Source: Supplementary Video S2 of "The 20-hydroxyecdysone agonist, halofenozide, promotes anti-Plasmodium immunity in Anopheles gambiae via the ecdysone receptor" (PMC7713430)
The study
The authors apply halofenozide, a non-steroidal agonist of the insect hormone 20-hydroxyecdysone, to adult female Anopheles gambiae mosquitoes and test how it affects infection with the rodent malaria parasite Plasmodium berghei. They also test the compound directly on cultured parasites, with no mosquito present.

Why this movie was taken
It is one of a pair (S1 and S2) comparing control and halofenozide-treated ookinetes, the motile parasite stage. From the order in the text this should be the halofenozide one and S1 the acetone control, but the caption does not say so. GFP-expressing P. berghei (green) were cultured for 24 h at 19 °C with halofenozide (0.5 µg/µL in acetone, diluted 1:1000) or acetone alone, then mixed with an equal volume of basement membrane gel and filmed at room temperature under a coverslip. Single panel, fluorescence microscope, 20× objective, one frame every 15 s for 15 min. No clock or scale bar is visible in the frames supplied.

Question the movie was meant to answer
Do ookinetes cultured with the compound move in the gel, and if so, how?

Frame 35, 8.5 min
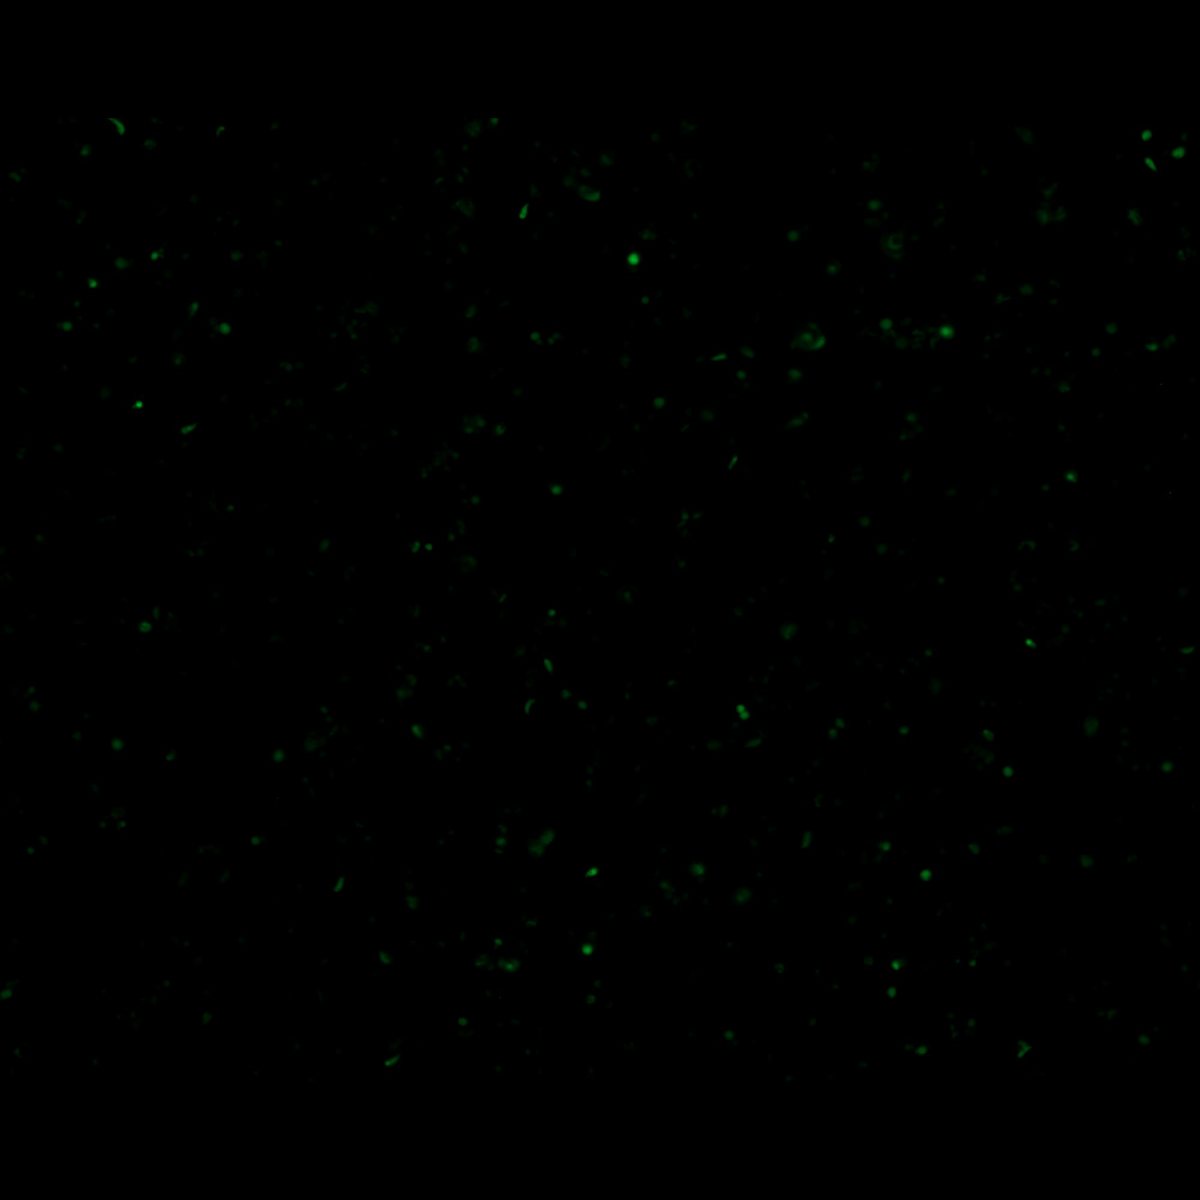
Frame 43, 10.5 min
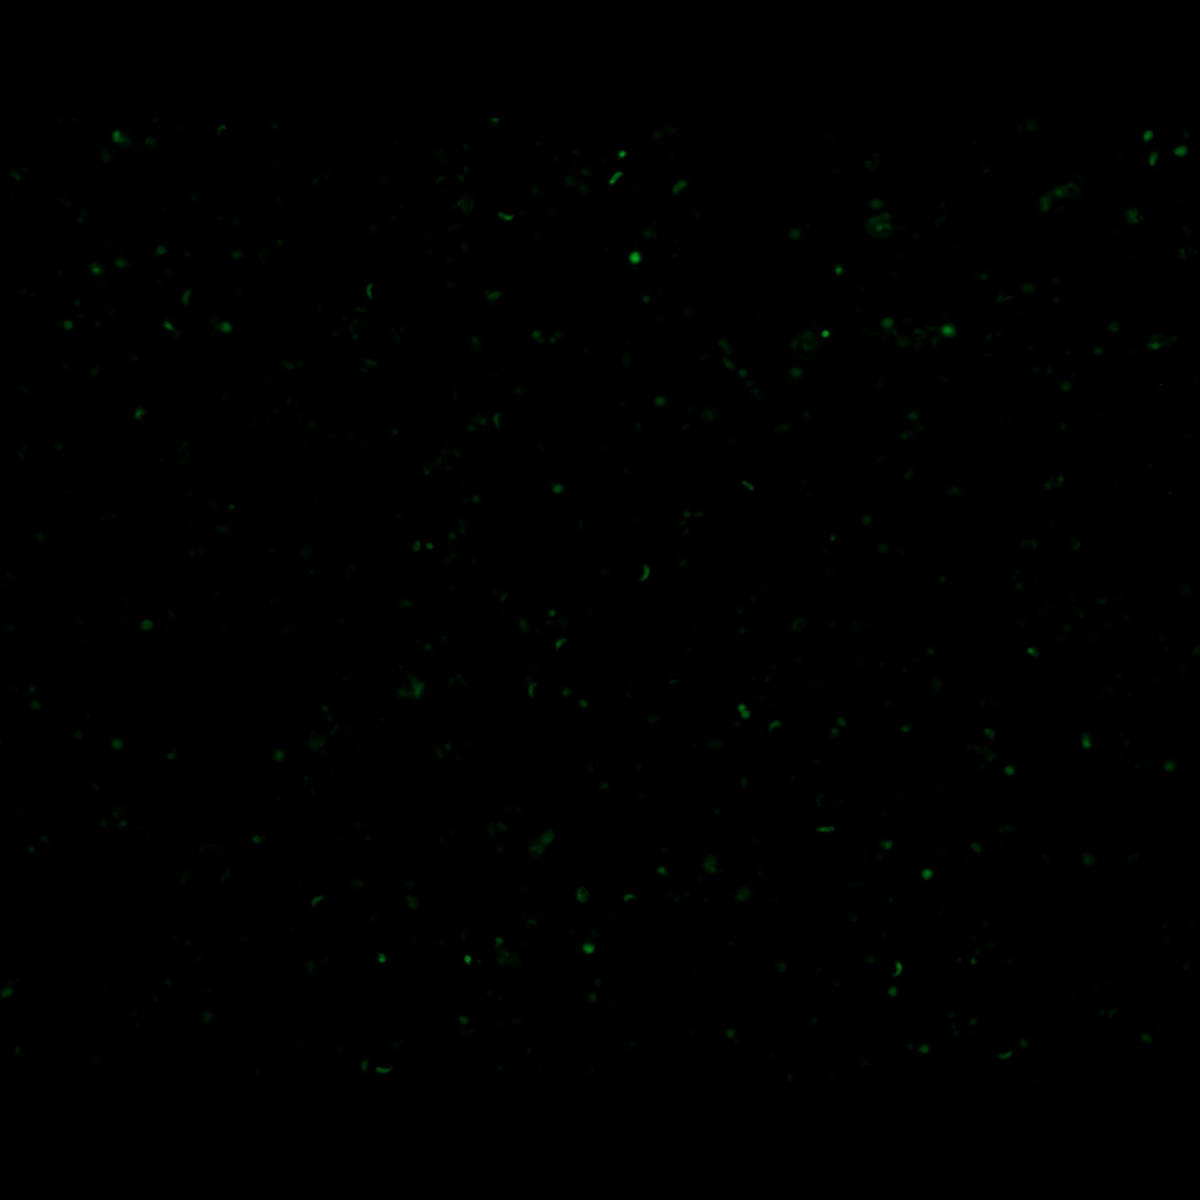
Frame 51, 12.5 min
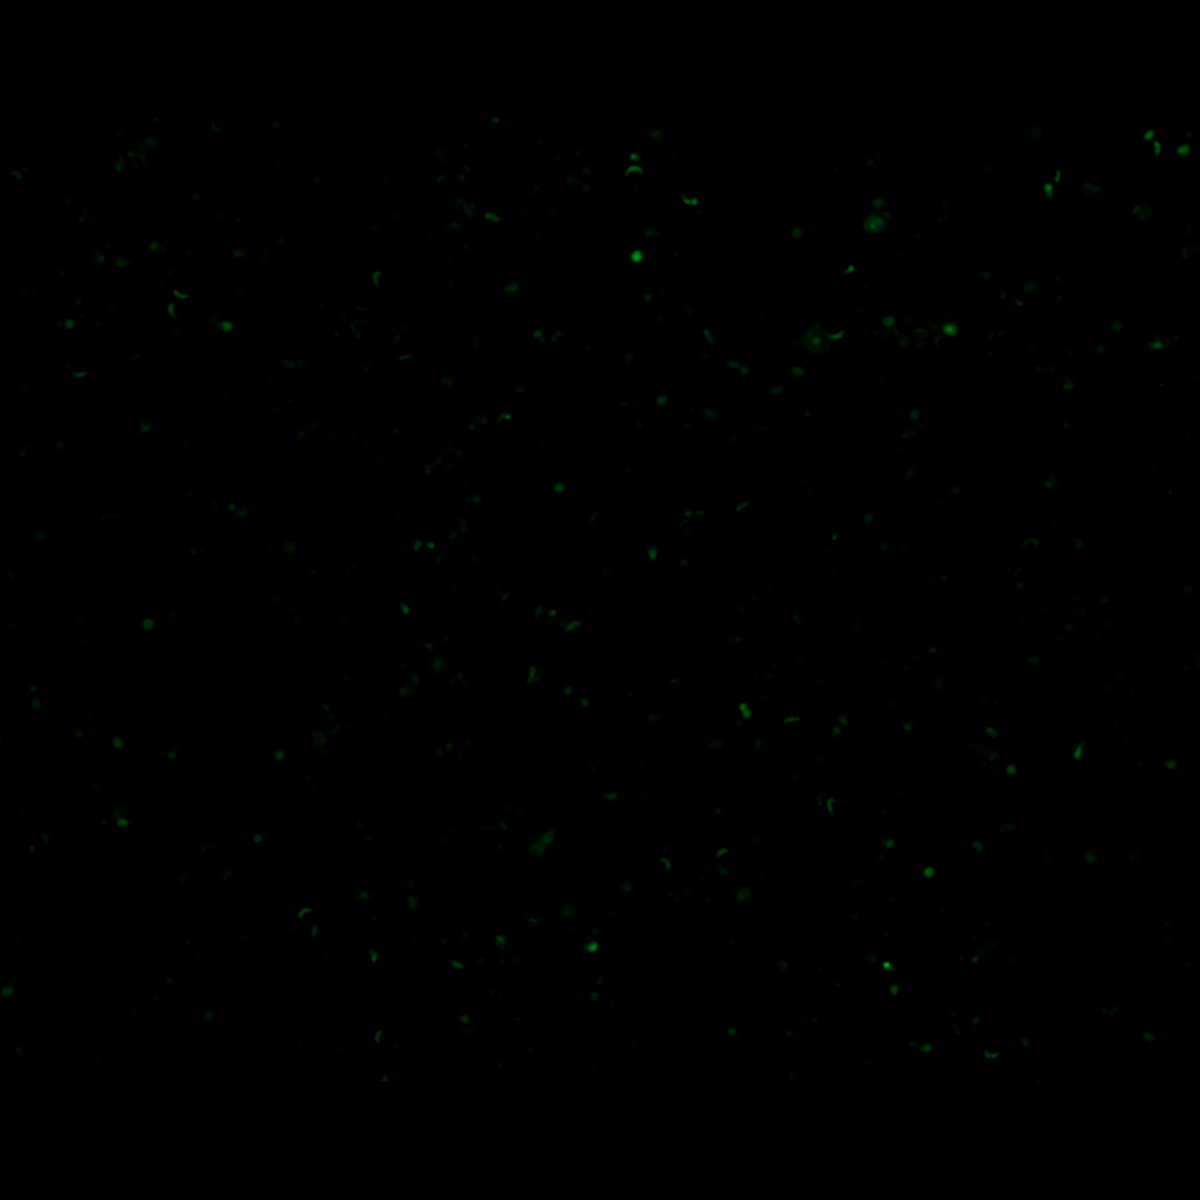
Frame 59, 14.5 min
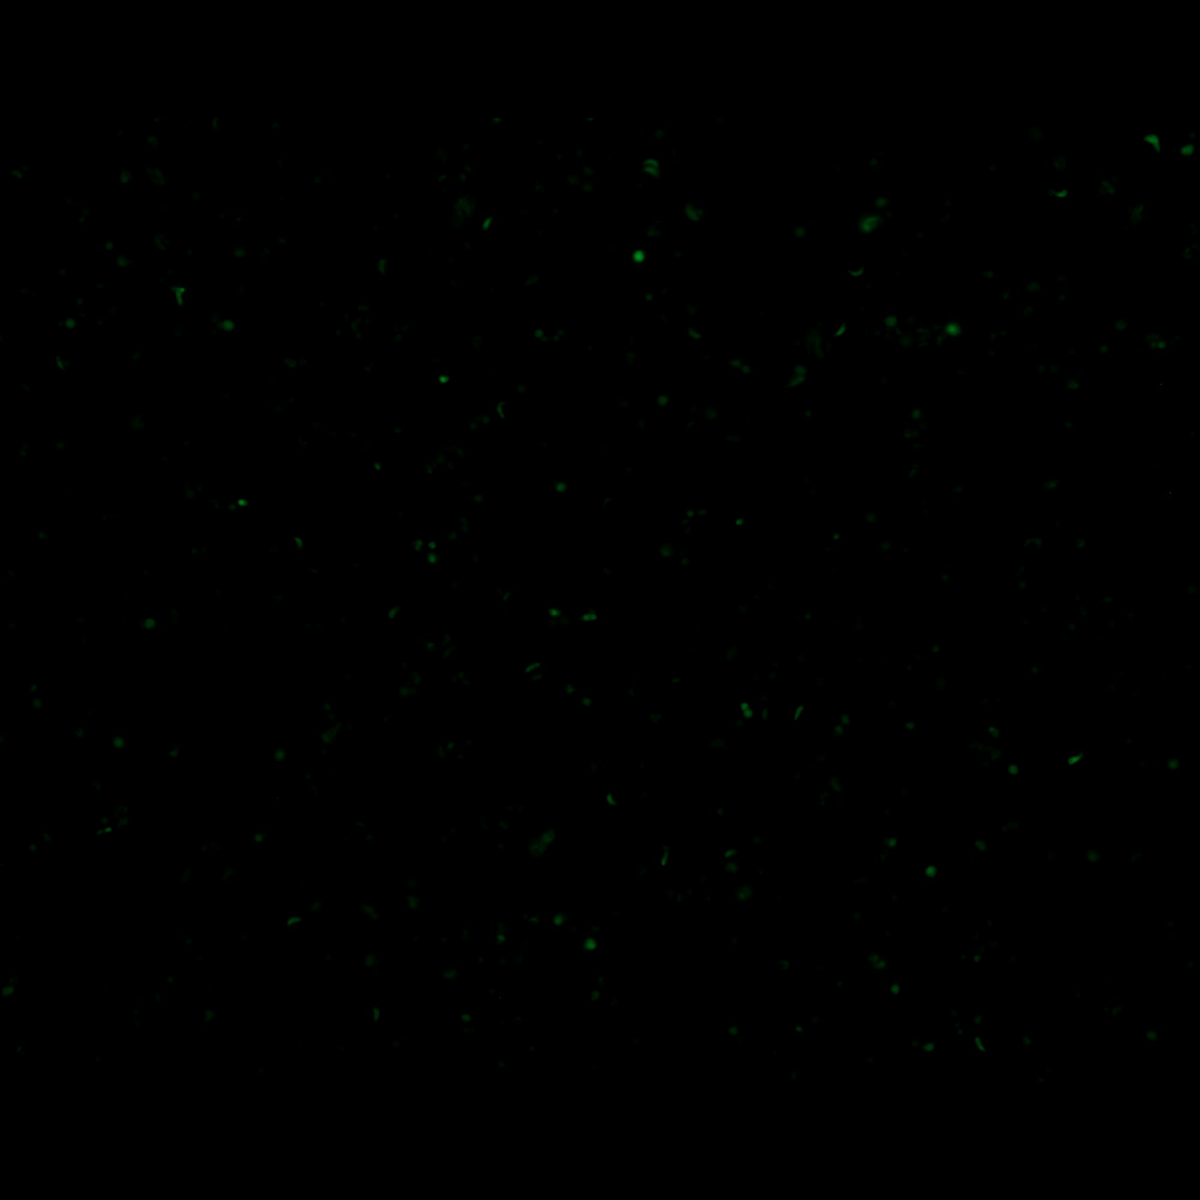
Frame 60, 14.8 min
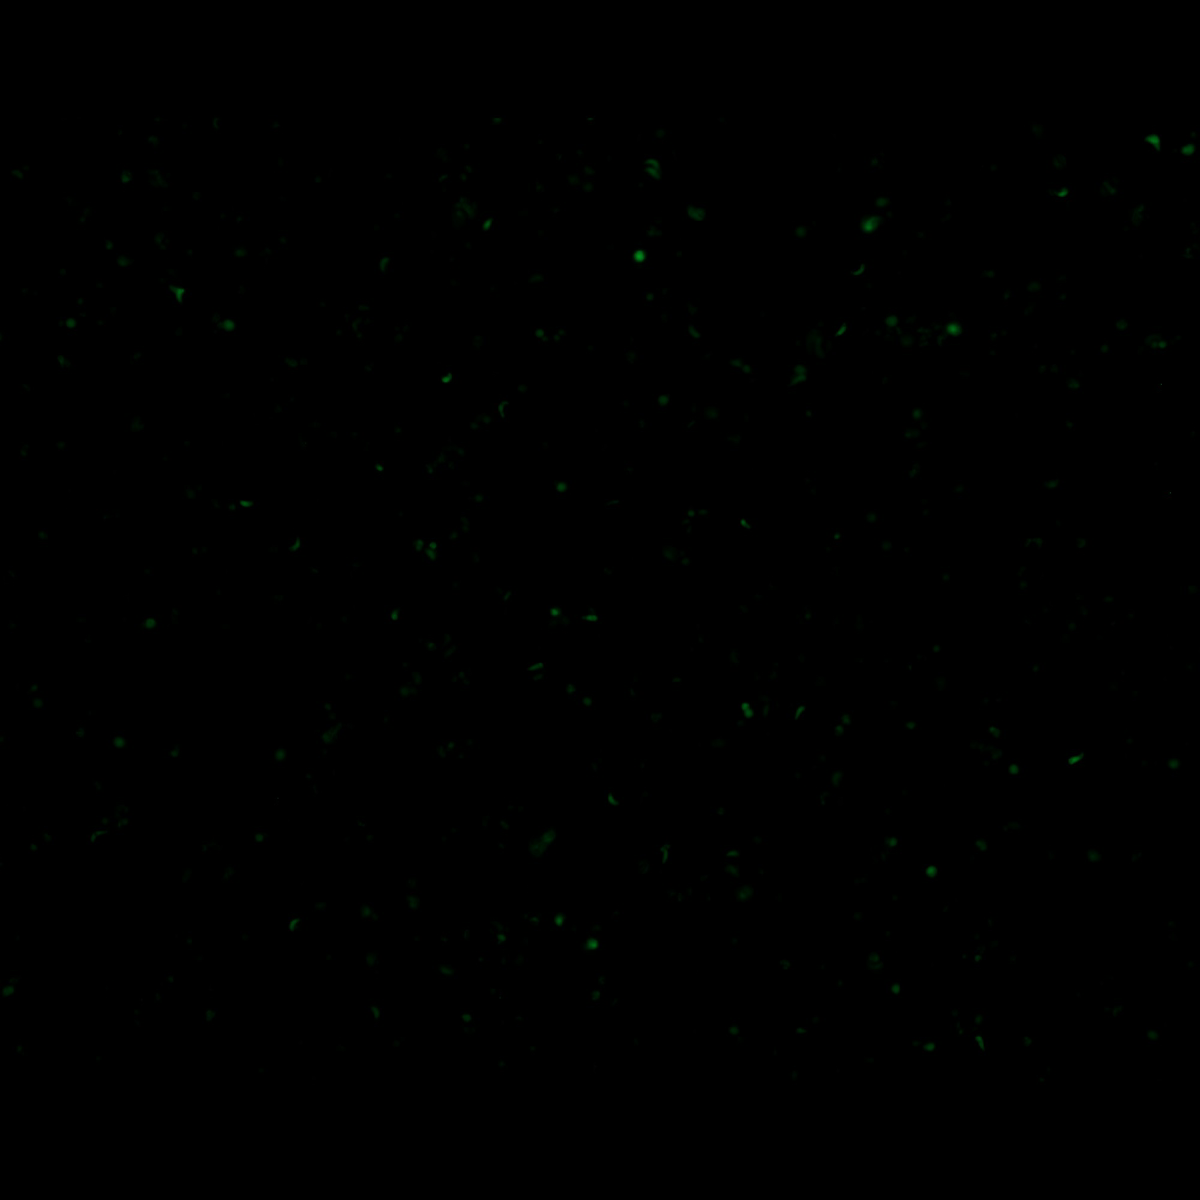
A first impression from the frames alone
An ookinete stands end-on, in focus and fixed for about 2 min, then lies down and barely advances to the end. Seen: beside a blurred halo, an arch at 8.5 min becomes a compact bright spot by 8.8 min. It holds focus, brightness and place to 10.8 min, opens into a crescent by 11.2 min, and then tilts slowly with very little advance to 14.8 min. The notes explain most end-on spots as gliding along the optical axis, but a parasite moving at the earlier speeds should have blurred within 2 min. Inference: this is a real stall, either held by one pole or with thrust lost, followed by slow pivoting. Pole-first attachment to a surface such as the glass would look like this. So would a motor that turns the body without gaining traction. Other work describes pole-first contact before invasion, but nothing here shows invasion.

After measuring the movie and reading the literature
One gliding malaria parasite pauses on its end
One malaria parasite out of 29 followed through end-on turns in this movie stood in place and in focus for about two minutes, then lay down and moved very little; such turns are an ordinary part of corkscrew gliding but this one lasted unusually long, and nothing shows that the cell was held by one end or touching the glass.

What would settle this, depth, is missing: there is no z-stack, no marker for the front pole and no record of the glass. The claim is therefore limited to one cell and to strong slowing, not a proven stop.

Ookinetes glide through gel on a left-handed corkscrew path. In one focal plane such a cell is a crescent when flat and a bright dot when end-on. The observation holds. A blurred arch on a halo draws into a point at frame 36; from frame 37 to 44 it is a compact dot staying within about 2 px after drift correction. It opens at frames 45-46, creeps about 4 px, and over frames 54-60 moves about 2 px while turning some 17 degrees. It is not perfectly constant: after frame 39 it dims by a quarter and widens slightly while neighbours A and D keep their width.

Is this more than an ordinary end-on turn? Such turns are common: 36 screened episodes in 29 tracks here, 65 in 37 tracks in S1. I multiplied each stand's duration by the cell's own earlier speed. The median is 1.01 body lengths in S2 (24 tracks) and 0.86 in S1 (34), as expected if a dot lasts about as long as the body takes to glide its own length. This cell reaches 3.6, the largest of 58; a slower re-traced speed still gives about 2.8. The stand also exceeds the published helix period of 1.6 min, and the cell was slow once flat.

Against this, its earlier speed comes from a blurred shape, an extreme among 58 can be chance, and at its later speed it could have moved less than a body length in depth and kept focus. Slow axial gliding thus remains open.

Pole anchoring is not supported: the tip that marked the dot slides about 10 px after the cell lies down while the visible body shortens. Lost traction, gel resistance and photodamage cannot be told apart; cells in both movies slow over 15 min.

The full sequence occurs in 1 of 29 end-on tracks here and 0 of 37 in S1, where track 240 resembles it loosely. One cell gives no tie to halofenozide.

The paper says only that both groups glided normally; Figs 1-3 and the supplement text plot no motility. The nearest paper is PMC4286792, which describes helical gliding and cites stationary rotation; pauses between corkscrew units are reported in Toxoplasma (PMC3906025). What remains new is one long end-on stand: a modest new case of a known kind.

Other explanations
1. Slow axial glide without a true stop (a form of the best explanation). At 1.2 px/15 s it would move about 10 px in eight frames, under one body length, and could stay in focus; dimming and widening after frame 39 fit. Not separable from a pause without depth data. About 40%.
2. Ordinary end-on phase at normal speed. For: 28 of 36 S2 episodes are the same kind of turn lasting 3-4 frames. Against: largest dwell-times-speed value of 58 tracks. About 15%.
3. Anchored by one pole to glass or another cell. For: on opening, the left tip lies at the spot. Against: that tip then moves about 10 px (x 822 to 832.5) while visible length falls from 15.8 to 11.3 px, so it is not held afterwards. Holding during the 2 min itself is untested. About 8%.
4. Motor turning the body without traction: slow pivot fits; gel resistance or falling motor activity fits equally. Untested.
5. Photodamage or gel setting: median speed falls in both movies (S2 4.57 to 2.46, S1 2.49 to 1.15 px/15 s over 15 min). May contribute to the late slowness; this cell's change is more abrupt.
6. Cell replacement or artefact: continuous shapes, stable neighbours; under 5%.

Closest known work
Nearest: PMC4286792 (opened). P. berghei ookinetes in Matrigel move in left-handed helices, 10.5 um/min, period 1.6 min, radius 2.2 um, pitch 12.6 um, and it cites an earlier description of stationary rotation (Vlachou 2004, not opened). Same species, stage, type of gel and turning gait. What is left as new: one cell's 2-min end-on stand followed by slow pivoting; not found in the passages read.
PMC3906025 (opened): Toxoplasma in Matrigel 'paused temporarily for a variable period' between corkscrew units. Same kind of pause; different genus, recordings of about a minute.
PMC3402405 (opened): ookinetes in Matrigel glide helically at 6.8 um/min; attached or waving sporozoites known on glass were absent in Matrigel.
PMC7471008 (opened): cites stationary rotation, reports spinning on the midgut surface and slowing on cell entry; in vivo.
PMC8033522 (opened): ookinetes stop on glass within about 3 h; vertically moving sporozoites quickly leave focus. No upright ookinetes in the passages read.

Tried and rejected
Wrong start coordinates stopped the first tracking run (fixed). Phase-correlation drift under-corrected S2 and let round cells into the spot list; replaced in a check. The 'once fast, later stalled' screen (14 of 94 S2 tracks, 30 of 69 S1) includes clumps, round cells and identity swaps when viewed, so it is not used as a rate. The earlier pooled duration-speed correlations counted cells more than once; the one-per-track version replaces them and is weaker for S2 earlier speed. A brightness-width measure of stand duration was affected by swaps in S1 (up to 39 frames) and is not used; in S2 it gives 10 frames for this cell, where the quartiles are 4, 5, 5.75 and the maximum 12. The target's automatic track before about frame 32 mixes halo cells; the backward trace in a check may also do so. Side note: S1 cells were about half as fast as S2 cells (1.6 versus 3.5 px/15 s), one field each and file identity inferred, so no drug effect is claimed.

